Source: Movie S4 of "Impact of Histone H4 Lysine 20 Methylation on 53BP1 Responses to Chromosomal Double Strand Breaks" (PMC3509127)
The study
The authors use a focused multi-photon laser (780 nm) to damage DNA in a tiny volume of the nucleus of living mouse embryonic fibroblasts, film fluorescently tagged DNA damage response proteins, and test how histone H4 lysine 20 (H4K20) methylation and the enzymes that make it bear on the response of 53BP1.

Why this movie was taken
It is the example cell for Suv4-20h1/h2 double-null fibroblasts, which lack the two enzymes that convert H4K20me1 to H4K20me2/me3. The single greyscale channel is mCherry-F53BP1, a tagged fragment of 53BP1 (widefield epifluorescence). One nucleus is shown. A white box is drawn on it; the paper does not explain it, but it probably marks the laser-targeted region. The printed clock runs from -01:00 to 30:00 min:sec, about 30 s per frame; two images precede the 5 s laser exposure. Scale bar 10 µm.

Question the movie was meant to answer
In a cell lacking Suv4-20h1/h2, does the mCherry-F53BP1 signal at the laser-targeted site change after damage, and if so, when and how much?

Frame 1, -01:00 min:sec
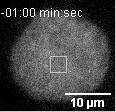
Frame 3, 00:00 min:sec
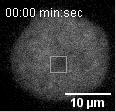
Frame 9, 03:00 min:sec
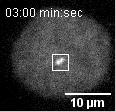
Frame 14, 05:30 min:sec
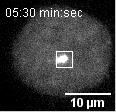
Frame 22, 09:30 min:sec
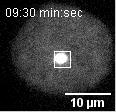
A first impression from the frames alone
A thin, two-lobed streak of captured mCherry-F53BP1 consolidates into a nearly round body within a few minutes. Seen: at 02:30-03:00 the captured fragment forms an oblique streak about 2 µm long with two brighter lobes. At 04:00-06:00 it is a compact mass with a tail at one end, and from about 07:30 it is nearly round. Inference: capture starts on a subset of chromatin, and then marks spread sideways, broken chromatin clusters, or the assembly rounds up. Display saturation can hide internal lobes and fatten edges, but it cannot remove a tail that was already bright. The tail looks less protruding between 06:00 and 07:30, and if that holds it would favour real compaction over saturation alone. In other work 53BP1 forms droplet-like assemblies; whether this fragment can do so is unknown.

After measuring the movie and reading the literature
Two-part repair streak only appears to round up
In one cell a tagged repair-protein fragment first lights up as a short two-part streak at the laser spot, and its later rounding is not a drawing together: brightening beyond the display limit, optical haze and one part outgrowing the other can explain it, with real sideways spreading possible but unproven.

First, what failed. The claim that the streak consolidates is not borne out, and neither is my own first alternative, that true spreading has been demonstrated.

In this one Suv4-20h-null nucleus the tagged 53BP1 fragment first appears at 02:30-03:30 as an oblique streak, about 1.7 by 0.9 µm. Two lobes about 1 µm apart describe it better than one ellipse in all three frames tested. No other movie of the five opened has a resolved two-lobe start; one of fifteen onset frames passed weakly. An elongated start occurs clearly in S8 and weakly in S10. So the start is real here, but it is one cell.

The outline later becomes nearly round: aspect ratio falls from 2.0 at 04:00 to 1.2 at 09:30. If the streak were drawn in, it should shorten or its tail retract. After removing the drawn box line, which exaggerates the tail, and registering to the nucleus, length at a fixed grey level rises from 7 px at 03:00 to 12.5 px at 06:30 and 15 px at 12:30. The tail end moves outward throughout, and width rises from 3.5 to 12.5 px. The first reader's own refutation criterion is met.

Why does it widen? Clipping of a fixed Gaussian shape alone is not enough. But this is widefield imaging, where a bright spot has a haze skirt. Two lobes of fixed width, brightening unequally, with a skirt and clipping, match the data as well as or better than growing lobes in four of five frames. Simulated fixed shapes with a skirt also return falsely growing widths. The model needs a very bright hidden peak and fits worse at 09:30, so it is not proven either.

Evidence for genuine spreading remains: S2, the least clipped movie opened, widens from 1.8 to 2.2 µm while its peak is constant, and all five other movies broaden, including GFP-MDC1 in wild-type cells. Yet S2 also broadens least, and my focus control was too noisy to exclude drift. Nothing here ties widening to Suv4-20h loss, and no chromatin or damage-mark label was imaged, so mechanism is untested. Compaction or droplet rounding has no support, though the clipped core could hide it.

The paper plots intensity kinetics only, in Figs 3, 5, S1 and S5; Fig 3B shows a larger, brighter late focus without comment. Growth and merging of 53BP1 foci within minutes are known (PMC5855741). What is left as new is a two-lobed first capture at one laser spot in one cell; unsaturated raw images would settle the rest.

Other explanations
1. Real outward spreading of the binding zone, or later filling of weaker peripheral sites: about 40%. For: level-170 width triples in S4; S2 widens at constant peak; broadening in 5 of 5 other movies including GFP-MDC1. Against: S4 fits without it; late widths are inflated by clipping plus skirt; the least clipped movie, S2, broadens least (1.73 to 2.25 µm). No γH2AX, ubiquitin or chromatin label was imaged.
2. Progressive defocus: about 4%. For: would widen S2 and S4 alike. Against: nuclear-edge fit shows no trend, but it is too scattered (5-11 px) to exclude drift.
3. Compaction, clustering or droplet rounding: about 4%. It predicts shortening or tail retraction; neither occurs. Core compaction beneath the clipped halo cannot be tested here.
4. Rotation or drift of the nucleus: about 2%. In-plane rotation 1-2 deg (f8 to f18) and drift about 4 px were registered out. Tilt untested.

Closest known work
Nearest opened: PMC5855741 (passages), live 53BP1-GFP foci in U2OS: alpha-particle foci enlarge in the first 20 min, and neighbouring foci merge. Same: growth and joining within minutes. Differs: ionizing radiation, human cells, no laser spot or rounding analysis. 
PMC12461648 (passages): compact versus amorphous, shape-changing 53BP1 foci with subcompartments. Differs: formed foci at super-resolution. 
PMC6321197 (passages): 53BP1 foci contain nanoscale clusters from 5 min after ions; fixed cells. 
PMC4756852 (passages): near-infrared femtosecond laser; γH2AX spreads nucleus-wide at high power; early 53BP1 shape not described in the passages read. 
Abstract openings only: PMC3408406, PMC8766474, PMC13502265, PMC12276361. 
Left as new: only the two-lobed first capture at a laser spot, in one cell.

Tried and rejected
My own first reading, that the signal itself spreads, was lowered from 70% to 40% after the fixed-core-plus-skirt fits and simulations. Nuclear-edge sharpness as a focus control: no values at first, then too noisy. Laser-bleach footprint (box/ring ratio 1.02, 0.80, 1.00): the patch is broad but was measured only inside the box and is blurred, so its outline is unknown. Onset fits with amplitude 32-43 (S2 f7, S8 f11) not used. Which lobe is larger after about 08:30 is degenerate between fits because the core is clipped. Searches found no streak-to-round report; abstract-level only.

